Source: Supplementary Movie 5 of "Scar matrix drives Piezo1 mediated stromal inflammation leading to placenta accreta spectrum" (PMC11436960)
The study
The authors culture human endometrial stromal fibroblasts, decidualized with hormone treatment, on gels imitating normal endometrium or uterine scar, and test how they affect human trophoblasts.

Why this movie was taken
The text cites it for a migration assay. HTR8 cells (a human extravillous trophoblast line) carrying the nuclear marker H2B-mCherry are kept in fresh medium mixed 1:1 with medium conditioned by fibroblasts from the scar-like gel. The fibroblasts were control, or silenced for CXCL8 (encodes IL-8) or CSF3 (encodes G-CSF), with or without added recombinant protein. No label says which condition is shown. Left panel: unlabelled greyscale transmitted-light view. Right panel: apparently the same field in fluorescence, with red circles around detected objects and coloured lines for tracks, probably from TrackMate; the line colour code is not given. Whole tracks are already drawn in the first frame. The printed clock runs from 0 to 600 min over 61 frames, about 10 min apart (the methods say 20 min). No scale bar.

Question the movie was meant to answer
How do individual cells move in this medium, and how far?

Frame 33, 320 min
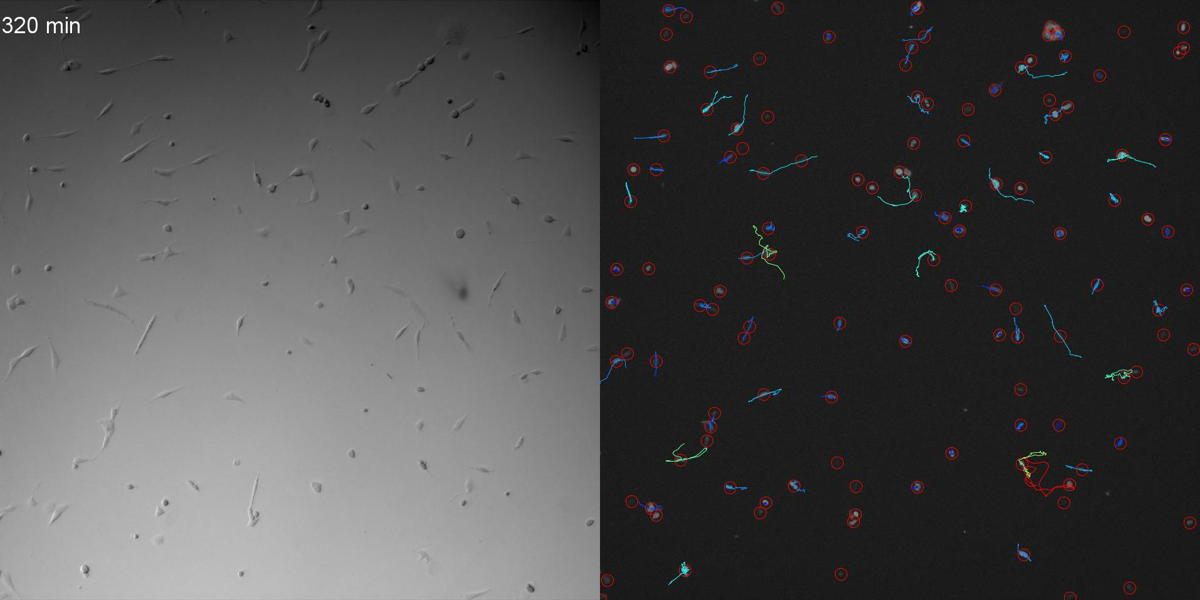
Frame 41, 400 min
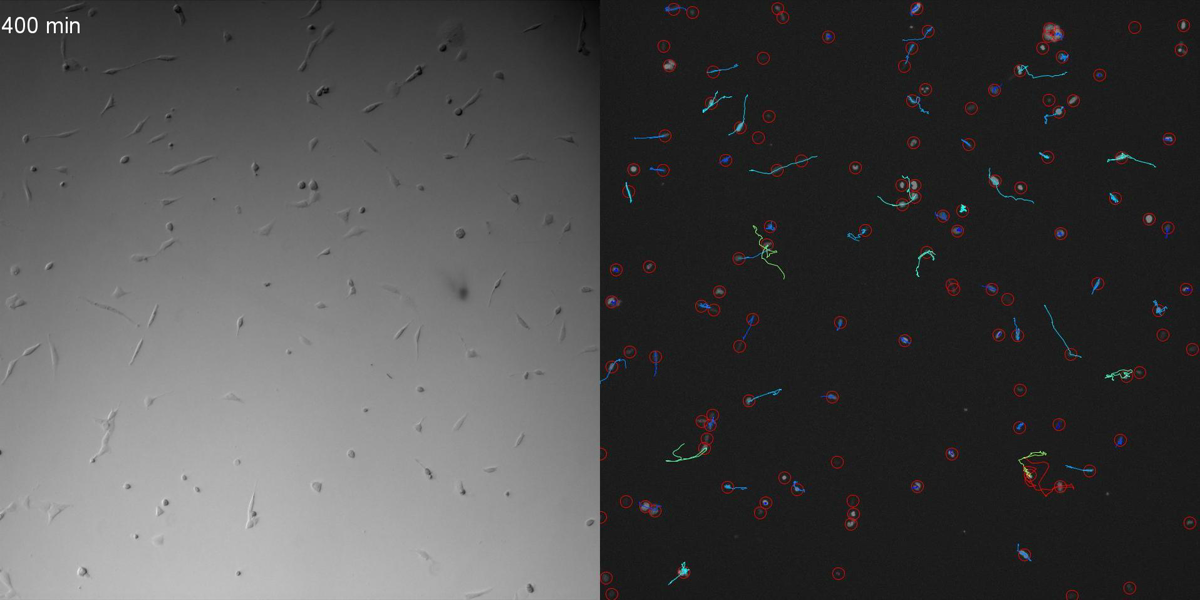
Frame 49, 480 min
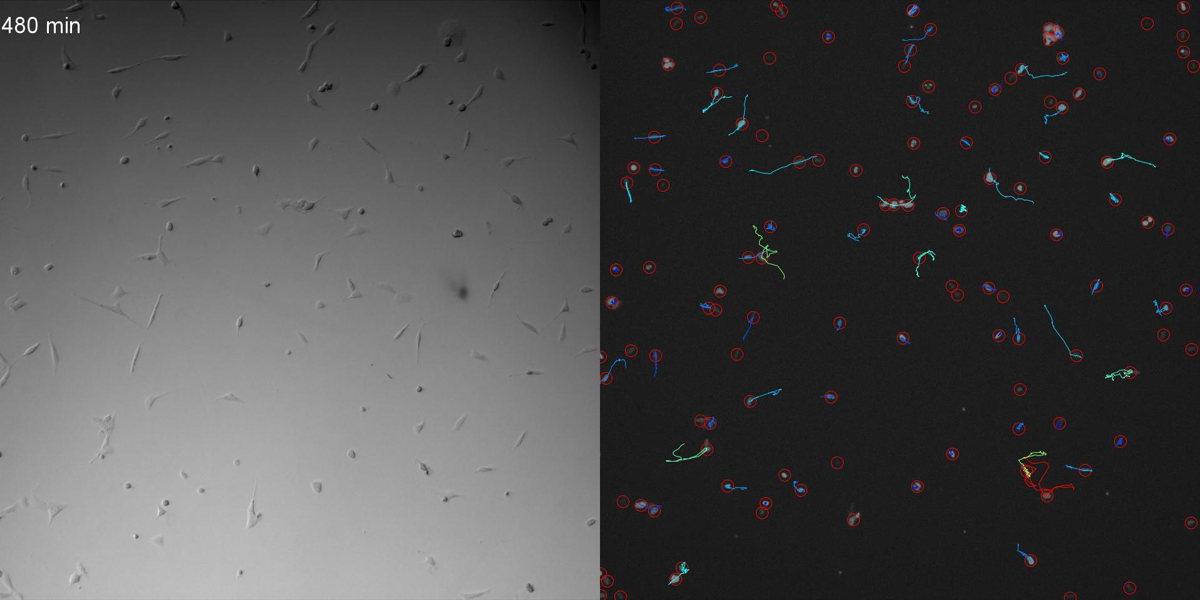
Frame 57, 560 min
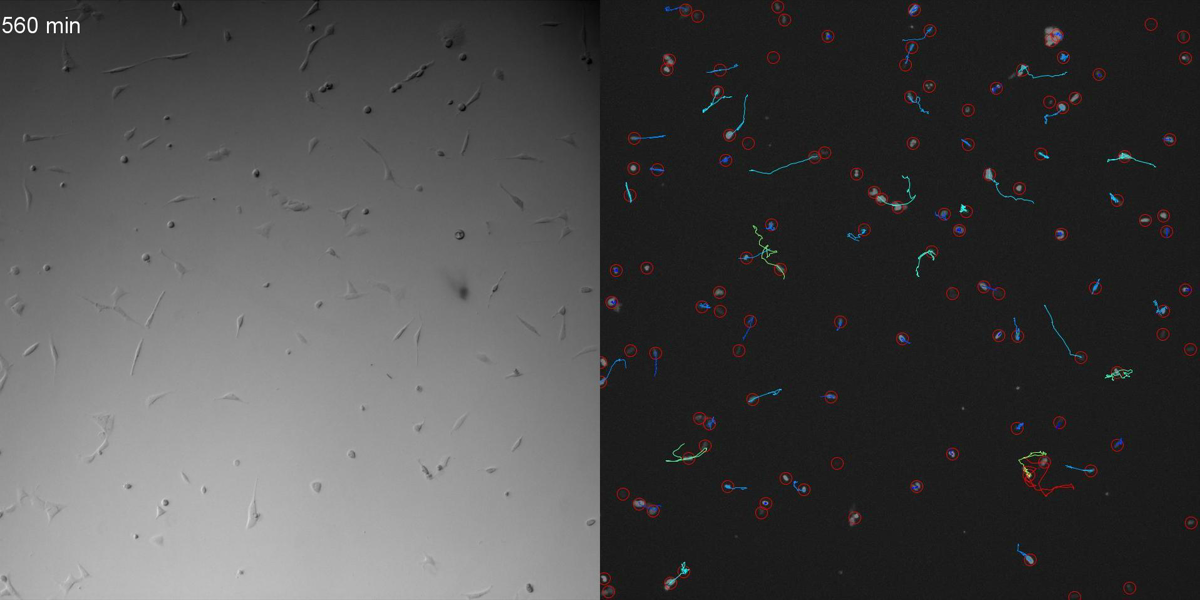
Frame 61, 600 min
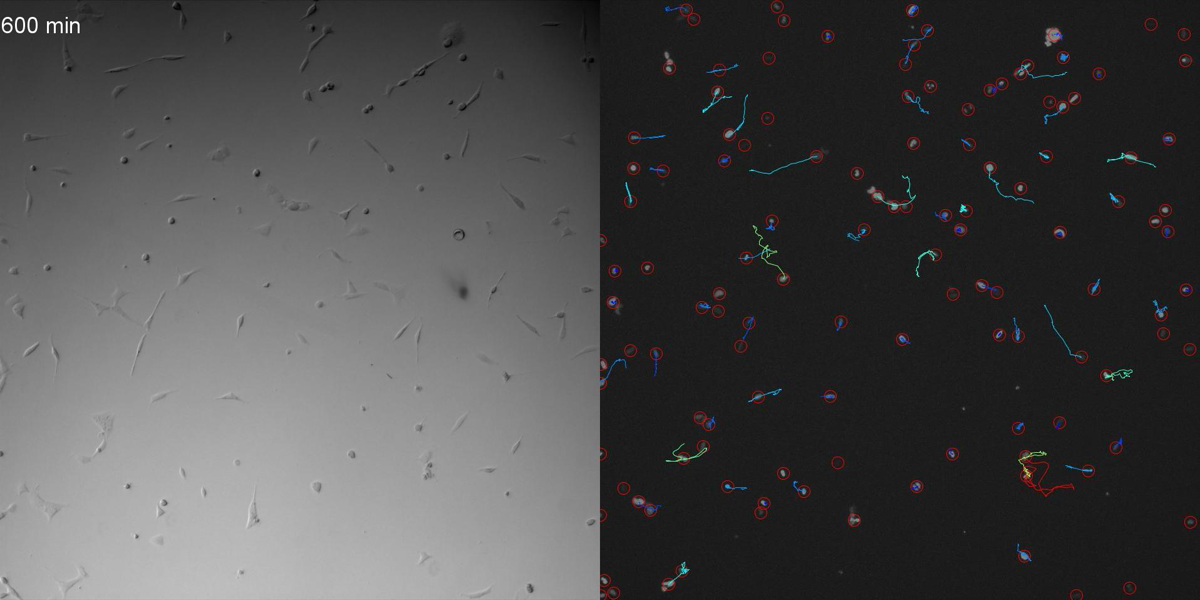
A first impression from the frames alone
Crawling trophoblasts pick up and carry small dark, probably dead cells. Seen: in the lower left, a cell that collapsed at 10 min and never respread starts moving with the flat cell pressed against it from about 300 min. In the lower right, a dark body that had not moved travels with the roaming cell from about 360 min, and that cell later arrives at another dark clump. Two independent carriers make chance overlap less likely. Known: many non-professional cells can take up dead cells. Inference: these trophoblasts may bind, tow or engulf corpses while migrating, a possible clearing behaviour that the migration assay does not measure. Uptake itself is not resolved.

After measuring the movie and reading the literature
Moving placental cells haul dead neighbours along
In one sparse culture, two crawling human trophoblast-line cells touched small, dark, dead-looking bodies that had been still and then carried them along for hours, probably stuck to the outside, while at least three other such bodies next to cells were not carried.

What cannot be tested comes first: this movie has no death dye, membrane marker or optical sections, so death, surface position and mechanism are inferred. What is seen is 2 pick-up-and-carry events in one movie, against 3 of 3 other dark bodies examined beside cells that were not carried.

In the lower right a compact dark body sits within about one pixel for over five hours. At frames 33-34 a spread cell's trailing process sweeps against it, and the body at once begins to move. It then stays 2-11 pixels from the carrier's nucleus and ends 51 pixels away. Four other dark bodies followed with the same tracker end within 0.3-1.7 pixels of their starting points, and drift is at most 0.2 pixels, so drift and noise cannot explain it.

In the lower left we see the body's origin. A spindle cell at frame 1 is rounded and blebbing ten minutes later, breaks into lobes and swells into a pale sphere with a dark cap, a standard picture of apoptosis. A flat neighbour reaches it, rests against it, and from about frame 29 pulls it along, net 37 pixels. Later it lies at that cell's tail tip and finally at the contact with an adjoining spindle: a possible hand-over, seen once.

The first reader's interpretation is partly right. Binding and towing are well supported for these two cells. Clearing or engulfment is not: both bodies keep a sharp outline, protrude and change sides, and I saw no vacuole. Against my reading, the lower-right body overlaps the cell middle at frames 53-55 and the lower-left one shrinks, so partial uptake remains possible. The overlay spoils the bodies' nuclear signal. The clump reached by the lower-right carrier is not simply dead; one member crawls and has a bright nucleus. Contact is not enough: another body is pushed for hours yet ends 7 pixels from its start. Plain stickiness of dying cells could explain everything.

Five other movies opened show spheroids, monolayers or a 3D gel, so repetition is untestable. The paper's text, Fig. 3 and supplementary legends treat this movie only as a source of speed and distance.

Attach-and-drag of whole corpses has been filmed in non-migrating astrocytes, with engulfment proven, and mouse trophoblast is known to be phagocytic (abstract). What remains new is towing by migrating HTR8 cells: a small new instance of a known kind.

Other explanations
1. Engulfment (efferocytosis) within the movie, about 15%. For: lower-right overlap at 2-3 px from the nucleus at frames 53-55; lower-left shrinkage. Against: the lower-right body is back at the side by frames 56-61 (up to 11 px), the lower-left one sits at a tail tip; no vacuole seen.
2. A live rounded cell moving itself, about 10%. For: no death dye; some round cells here respread, for example the pair at (106,300); the lower-right body had a tracking circle, so it may hold some nuclear signal. Against: the lower-right body did not move for over 5 h, started at contact and never spread; the lower-left one blebbed and fragmented.
3. Part of the carrier (bleb, nucleus), under 3%: both bodies were separate beforehand and the mCherry nucleus is a different object.
4. Chance overlap, drift or encoding artefact, under 2%: drift at most 0.2 px, controls static.
5. Passive snagging on a retracting process or plain stickiness, without recognition: not separable from the best explanation, and favoured by the 3 bodies left in place.

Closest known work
Nearest opened: PMC3312890: time-lapse of astrocytes in culture, whose processes adhere to dead cells, drag them to the cell body and later engulf them; many corpses stay attached to the outside for a day. Same: non-professional cell, whole corpse, attach-and-drag. Different: those astrocytes did not migrate, and uptake was proven by confocal and electron microscopy. What is left as new: the same kind of towing by migrating HTR8 cells, 2 events, without proof of uptake.
PMC10820749 (abstract only): exchange of dying cells from Müller glia to microglia in zebrafish; resembles the possible lower-left hand-over.
PMC1215515 (abstract only): mouse trophoblast is strongly phagocytic (red cells); same lineage, different species and cargo, no towing.
PMC3728300 (abstract only): CD14 gives non-myeloid cells rapid tethering of apoptotic cells; a possible mechanism.
PMC5712531 (abstract only): review; engulfment by fibroblasts, endothelium and epithelium known for half a century.
No paper found on migrating HTR8 or human extravillous trophoblasts towing corpses; the search covers open titles and abstracts only.

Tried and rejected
Corpse mCherry signal: rejected, because drawn circles and tracks corrupt the pixels (negative values at the lower-right body) and the carrier nucleus bleeds into it. Uptake rate and carried fraction from automatic dark-body detection: rejected, because 123 peaks mix live and dead cells and the tracker hops between them. Carrier speed before and after pickup: not claimed with two events. Third carrier at (514,379): rejected as transport, net only 7 px. Second dark body in the lower-right group: possible third case, not counted, because it could not be followed reliably. A long-lived attached pair at (120,172) and the merging pair at (106,300) look like live cells.

